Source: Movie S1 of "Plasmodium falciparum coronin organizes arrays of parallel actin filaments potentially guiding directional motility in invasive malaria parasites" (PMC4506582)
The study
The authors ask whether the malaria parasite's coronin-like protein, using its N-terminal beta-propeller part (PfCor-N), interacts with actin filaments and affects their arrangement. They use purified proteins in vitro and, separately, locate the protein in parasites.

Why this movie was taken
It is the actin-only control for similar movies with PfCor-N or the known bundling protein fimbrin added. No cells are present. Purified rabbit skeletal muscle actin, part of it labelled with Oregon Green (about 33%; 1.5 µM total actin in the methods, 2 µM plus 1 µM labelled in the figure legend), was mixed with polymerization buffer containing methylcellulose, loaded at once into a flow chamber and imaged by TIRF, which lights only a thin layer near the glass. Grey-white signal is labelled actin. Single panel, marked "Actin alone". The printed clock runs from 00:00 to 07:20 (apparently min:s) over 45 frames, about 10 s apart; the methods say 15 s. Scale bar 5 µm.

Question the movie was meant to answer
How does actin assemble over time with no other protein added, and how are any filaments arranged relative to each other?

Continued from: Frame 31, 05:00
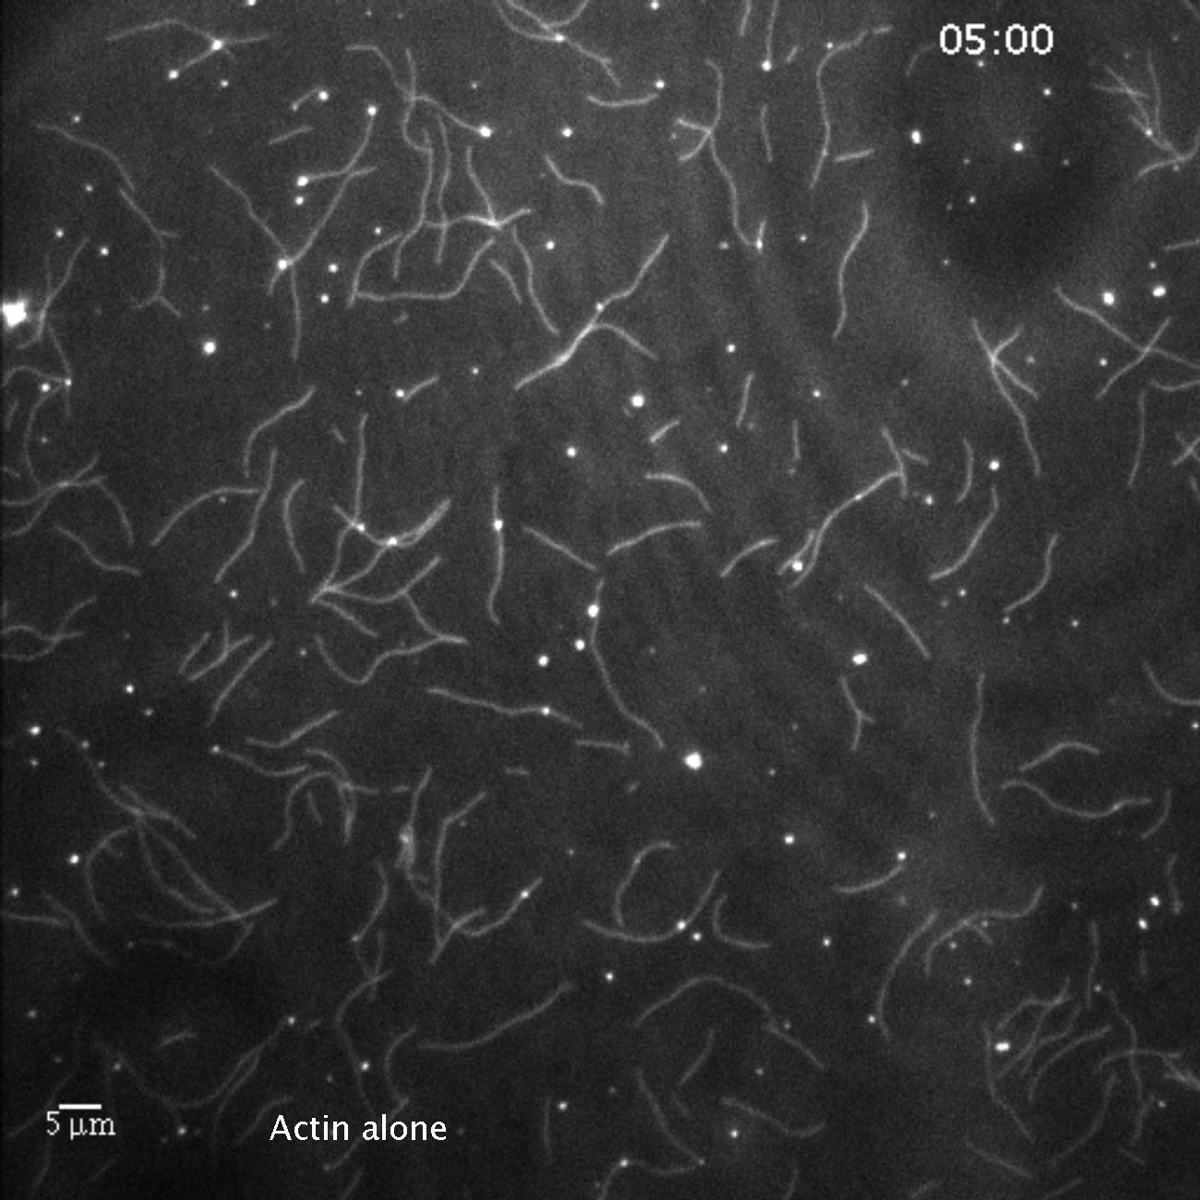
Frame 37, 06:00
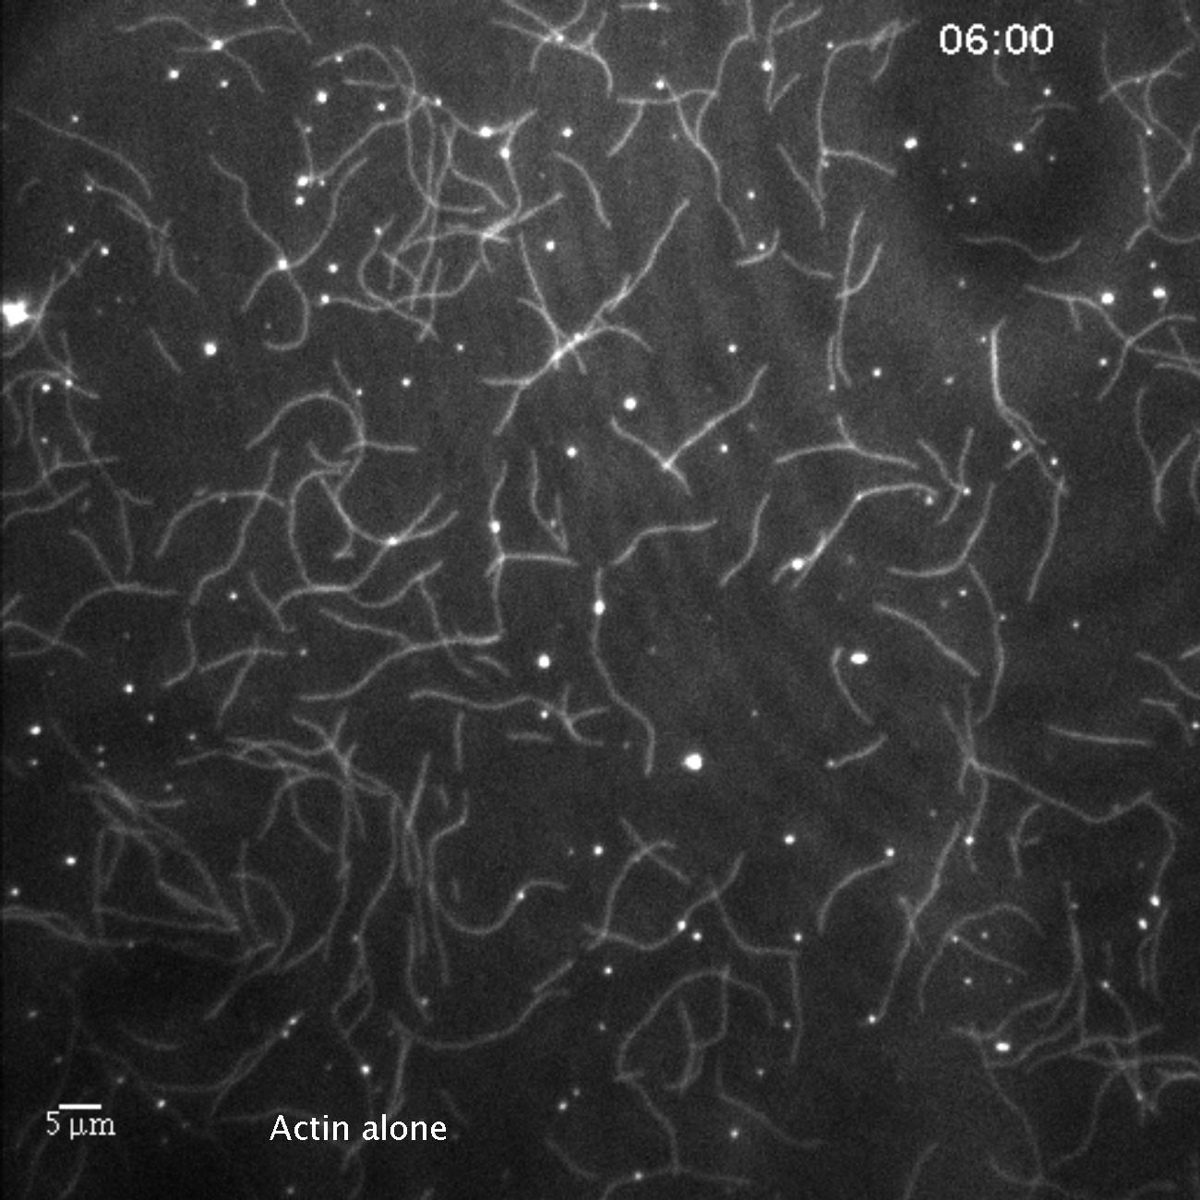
Actin is still elongating while the longer filaments tangle into a denser mesh. Most filaments that can be followed gained about 3–4.5 µm, or roughly 19–28 subunits per second by the printed clock, so growth shows no clear slowing and monomer is probably not yet limiting. The longest that can be traced from end to end measures about 27 µm; overlaps may join other apparent filaments by eye.

The splayed pair argues against progressive bundling. A third filament joins its contact, the bright stretch opens into a star, and its lower arm forks while the centre stays crossed. The opposite happens on the right, where crossed filaments close into a bright aligned segment about 9 µm long by 05:50. It is two to three times as bright as its separated arms, as expected of two or three filaments lying side by side. Crowding thus makes and undoes local alignments without crosslinkers.

Just below the star, two short filaments meet and become one line of roughly their summed length within about 20 s. That is too fast for elongation. The joint was thick, kinked and bright when they first met, which suggests overlapping tips, though end-to-end annealing remains possible.

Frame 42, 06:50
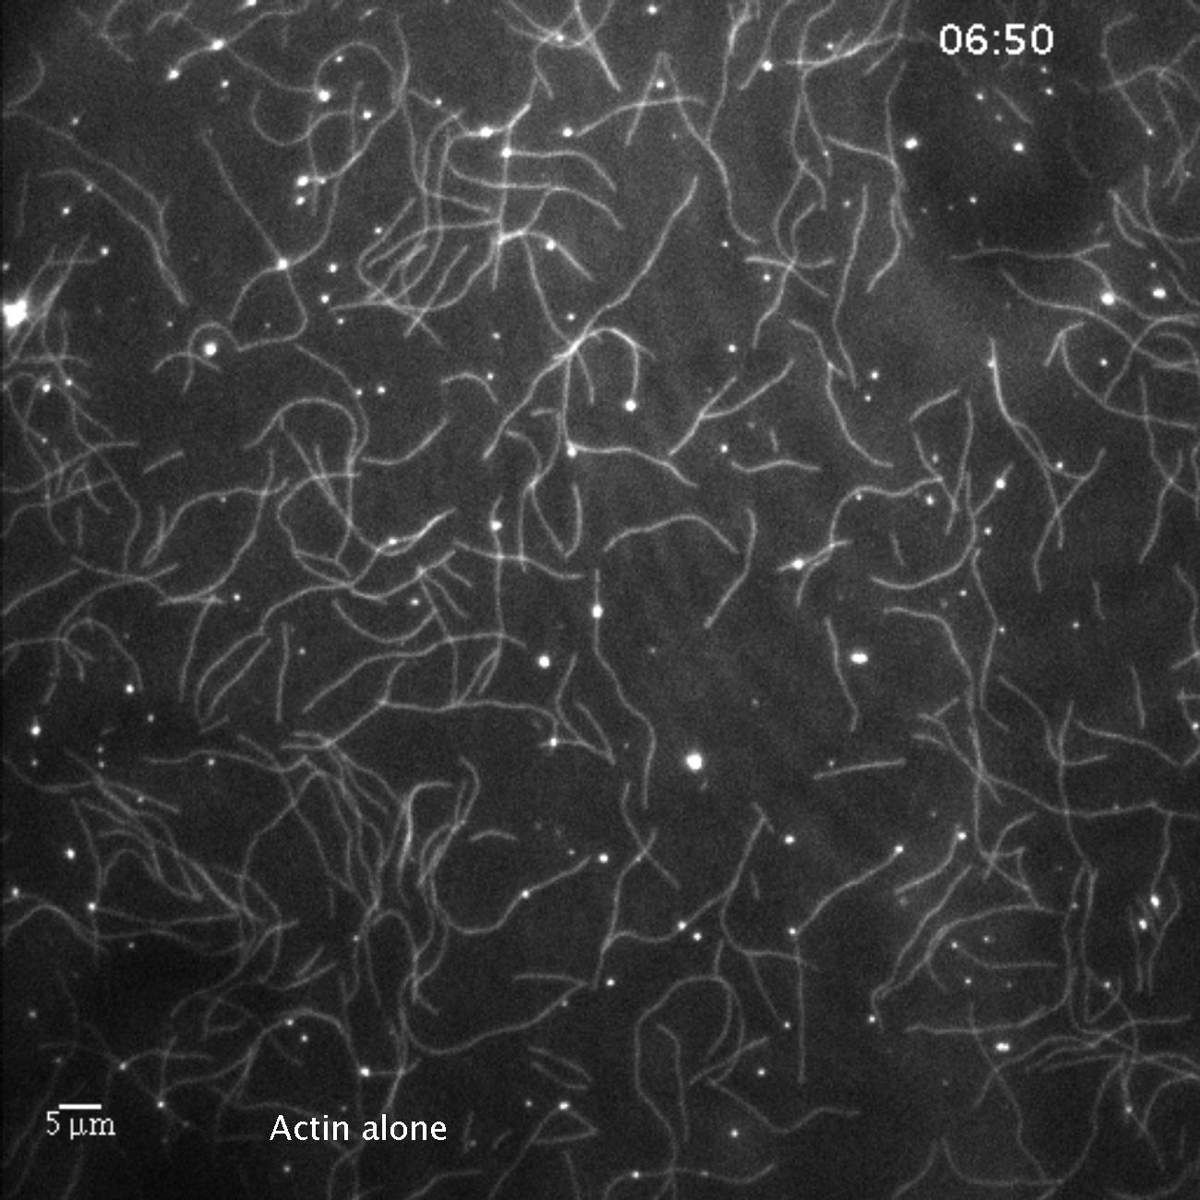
Actin is still elongating without clear slowing. Traceable filaments gained about 3.4–4.5 µm in 50 s, roughly 25–33 subunits per second by the printed clock. The long filament with a bright dot near its upper end is informative: the short stretch above the dot stays near 4.5 µm while the stretch below it lengthens from about 22 to 25.4 µm, suggesting that its fast-growing barbed end is the lower one.

The line below the star parts into two filaments by 06:10, then regains an overlapping fork, so tip overlap explains their joining better than annealing. By 06:50 the filament it crossed has separated too.

The star also loosens, then closes again into a bright contact with a curved arm. On the right, the bright segment persists: its two lower strands zip further together by 06:20, then part again by 06:50, so alignment does not spread lastingly. In the upper-left mesh, several filaments run side by side yet remain separately resolved. Crowding and filament length probably explain this loose order, without general bundling.

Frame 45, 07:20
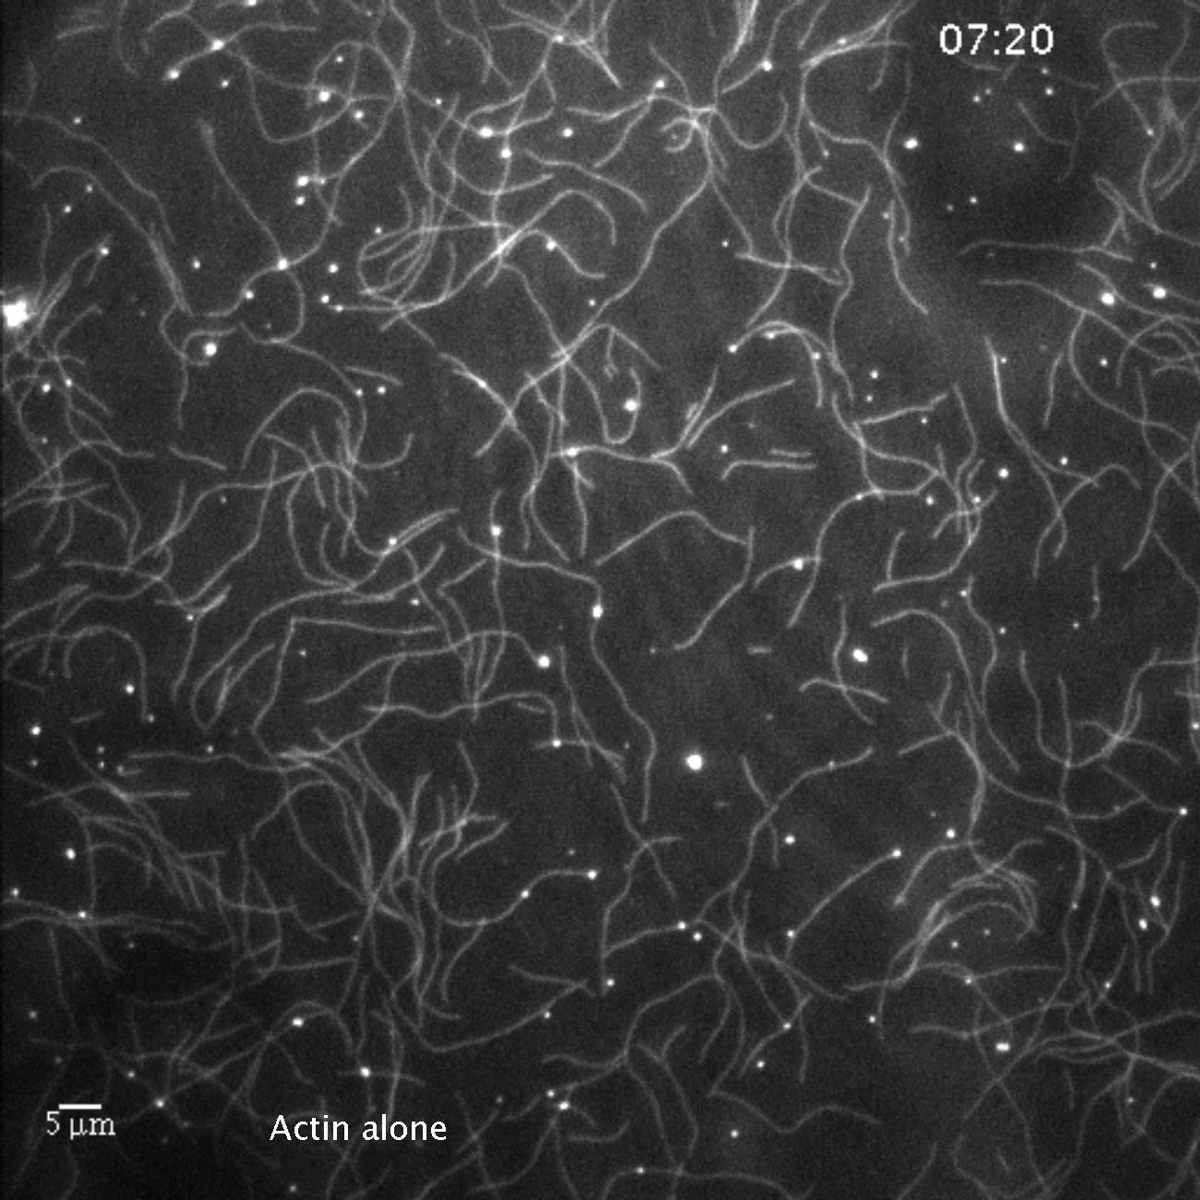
Actin is still elongating as the movie ends, so assembly has not visibly reached its plateau. Two traceable filaments gained about 1.5–2.5 µm in 30 s, roughly 18–30 subunits per second by the printed clock. Three intervals are too few to judge slowing.

Contacts keep rearranging. The star's bright centre dims somewhat as its filaments cross more openly, while its long upper arm meets filaments gathering into a new star near the top. At lower right, curved filaments sweep into nearly parallel arcs, touching in places but mostly separately resolved. The bright segment on the right has now held for about 90 s without lasting spread or thickening. A neighbour's tip also reaches the dotted filament's short upper end; the line looks continuous, but tip overlap explains this as well as annealing.

Alone, then, actin forms a dense, shifting mesh with local alignment, probably from crowding by methylcellulose. For PfCor-N or fimbrin, convincing bundling would need to be more widespread, thicker or more stable than this.

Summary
Purified actin assembles itself: ATP-actin forms nuclei slowly, survivors elongate, mainly at barbed ends, and methylcellulose crowds the filaments against the glass. At 00:00 only a few rods of 1–2 µm are present, so most actin is probably still monomeric. By 02:00 about forty filaments lie mostly apart at varied angles, the longest near 10 µm; some formed here, while others settled already grown from solution. The longest reach about 18 µm by 04:00 and 27 µm by 06:00. Followed filaments mostly gain 3.5–4.5 µm/min on the printed clock throughout, so monomer is not visibly exhausted and no plateau is reached. As filaments lengthen they bend, cross and touch. From about 02:10 contacts form, open and re-form in the central cluster, and from 04:00 across the field. By 07:20 the actin is a dense, shifting mesh with loose side-by-side runs and arcs. Crossing and crowding, rather than branching or crosslinking, are enough to explain it.

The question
Actin alone nucleates and elongates into individual, mobile filaments that become a loosely overlapping mesh. The movie answers this clearly for overall assembly and arrangement: compare separate filaments at 02:00, lasting contacts at 04:00, and meshes at 06:00 and 07:20. It answers only partly whether actin alone bundles. Most neighbours stay separately resolved, but one aligned segment on the right opens after 04:00, closes again by 05:50 and then holds for about 90 s. It is two to three times as bright as its own arms, so it probably contains two or three filaments, but TIRF cannot show whether they are bound. The companion PfCor-N movie has thicker, brighter and spreading strands, but it starts with roughly ten times more filament, so density must be matched: at similar total filament length (03:20 there, 07:20 here) the brightest tenth of its strands still exceed about 2.0 times the typical strand, against 1.6 here. One field of each cannot set the normal range.

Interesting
1. Growth rate may reveal the usable actin. About 25 subunits/s on the printed clock suggests roughly 2.3 µM, using barbed-end constants of 11.6/µM/s and 1.4/s (PMC4375888). The PfCor-N movie, labelled 3 µM actin, grows at the same rate, so PfCor-N does not visibly change elongation. A zoom apparently from that same recording prints 13 s per frame, not 10 s, which would lower the estimate to about 1.8 µM; 15 s would bring it near 1.5 µM. Confidence in the absolute value is low. Verified timestamps and an actin dilution series would settle it.

2. Bright dots may act as anchors. Several hold position while filaments touching them swing or bend; the upper-left dot has a filament across it at 03:00, beside it at 04:00 and across it again from 05:00 to 07:20. Sticky aggregates could therefore bias the arrangement. I am moderately confident of the association, less of true binding. Clarifying actin by ultracentrifugation, or changing surface passivation, would test this.

3. Long filaments develop local near-parallel order, seen at lower left and lower right by 07:20. Crowding and rising density could cause it; in other work methylcellulose alone bundles actin above about 0.2% (PMC2443286). Flow or settling could too. I am fairly confident of the pattern, not its cause. Measuring orientation correlation against filament density, with varied methylcellulose and repeated chambers, would separate these.

